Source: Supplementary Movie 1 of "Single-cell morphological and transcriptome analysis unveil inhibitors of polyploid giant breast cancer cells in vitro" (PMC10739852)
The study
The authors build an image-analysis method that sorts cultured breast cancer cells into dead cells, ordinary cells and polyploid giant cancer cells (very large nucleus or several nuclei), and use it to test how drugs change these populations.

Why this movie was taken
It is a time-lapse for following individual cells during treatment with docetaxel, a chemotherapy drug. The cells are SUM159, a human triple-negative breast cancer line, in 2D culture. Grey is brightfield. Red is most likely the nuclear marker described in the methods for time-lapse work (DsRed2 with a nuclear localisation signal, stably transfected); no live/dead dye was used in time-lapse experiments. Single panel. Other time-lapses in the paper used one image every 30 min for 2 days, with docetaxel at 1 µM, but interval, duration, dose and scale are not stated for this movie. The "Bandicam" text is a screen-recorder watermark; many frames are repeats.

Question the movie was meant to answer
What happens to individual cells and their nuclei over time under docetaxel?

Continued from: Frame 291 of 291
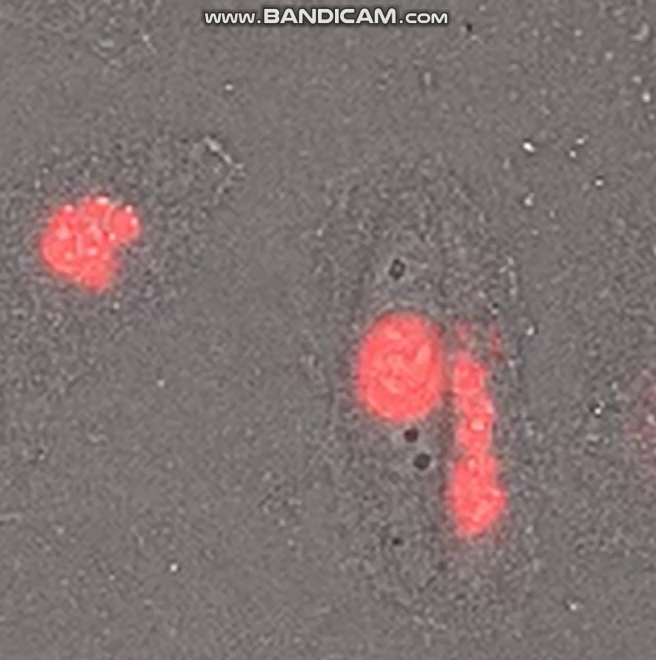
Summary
Docetaxel stabilises microtubules, which in other work leaves kinetochores poorly attached, so the spindle checkpoint delays anaphase. The probable DsRed2-NLS marker reports whether a closed nucleus can import protein. The interval is unstated, so times are frame numbers; only 18 distinct images make up the 291 frames.

At frames 1 and 40, three SUM159 cells were in interphase, with marker held in smooth oval nuclei. The upper cell had rounded by frame 74 and the second by frame 91, and marker filled both, as expected after envelope breakdown. Both stayed round and unfurrowed through frame 138, which suggests checkpoint arrest. By frame 153, both had respread without visible division and collected marker into lobed nuclei, most likely by mitotic slippage, in which cyclin B decays until Cdk1 can no longer sustain mitosis. From frame 170 to 291, these cells crawled while their nuclei changed shape; one nucleus stretched into a strip, then partly shortened. The third cell never visibly entered mitosis and kept a smooth nucleus, which nevertheless grew. None of the three visibly died.

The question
The movie answers partly. Two cells rounded (seen round at frames 74–138 and 91–138), left mitosis apparently undivided (frame 153), and survived to the end with misshapen nuclei that retained marker (frames 170–291). They resemble early polyploid giant cells; the upper one's nuclear outline ended almost twice its size before rounding. In other work, docetaxel-treated MDA-MB-231 breast cancer cells that slip also respread as flat, viable, multinucleated cells [PMC6962214]. The third stayed in interphase throughout, although its identity after its neighbour overlapped it near frame 138 rests on position. The movie cannot show DNA content or exclude failed cytokinesis between images. It also cannot separate one lobed nucleus from touching micronuclei, because marker displayed near saturation could hide narrow gaps. Three cells, no untreated control, and no stated dose or interval mean it illustrates possible fates but cannot give their frequencies or prove that docetaxel caused them.

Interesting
First, the nucleus of the cell that did not divide grew to about 1.8 times its starting outline, with a clear rise between frames 170 and 202. It may be growing through S/G2, re-replicating DNA, or simply flattening. I am fairly sure of the larger outline, but not of its cause. It means that nuclear size alone would not distinguish this cell from the slipped ones; shape does. Three-dimensional imaging with a FUCCI reporter and DNA quantification would test this.

Second, the second slipped cell's nucleus stretched through frame 278 and had shortened by frame 290, leaving faint marker near its former tip. This suggests a deformable nucleus under cytoskeletal tension, perhaps with rupture or pinching. The related taxane paclitaxel deforms interphase nuclei through microtubule–vimentin bundles and SUN2 in other work [PMC12863304], yet the third nucleus stayed smooth here, so slippage may have made the nucleus more deformable. The shape change is clear; rupture and mechanism are guesses. Lamin and cGAS reporters, with myosin or LINC-complex inhibition, could test it.

Third, the two cells were first seen respread at the same frame (153), although the upper cell rounded one image earlier. The sampling puts the upper cell's mitosis at four to six intervals and the second's at three to five, so their lengths may or may not differ. At 30 min per image that would be about 1.5–3 h, far shorter than the average 12–30 h before slippage measured in four other lines under a kinesin-5 inhibitor with death blocked [PMC3006339]. Either the interval was longer or the checkpoint held weakly; confidence is low. Minute-scale imaging of cyclin B and chromatin would decide.

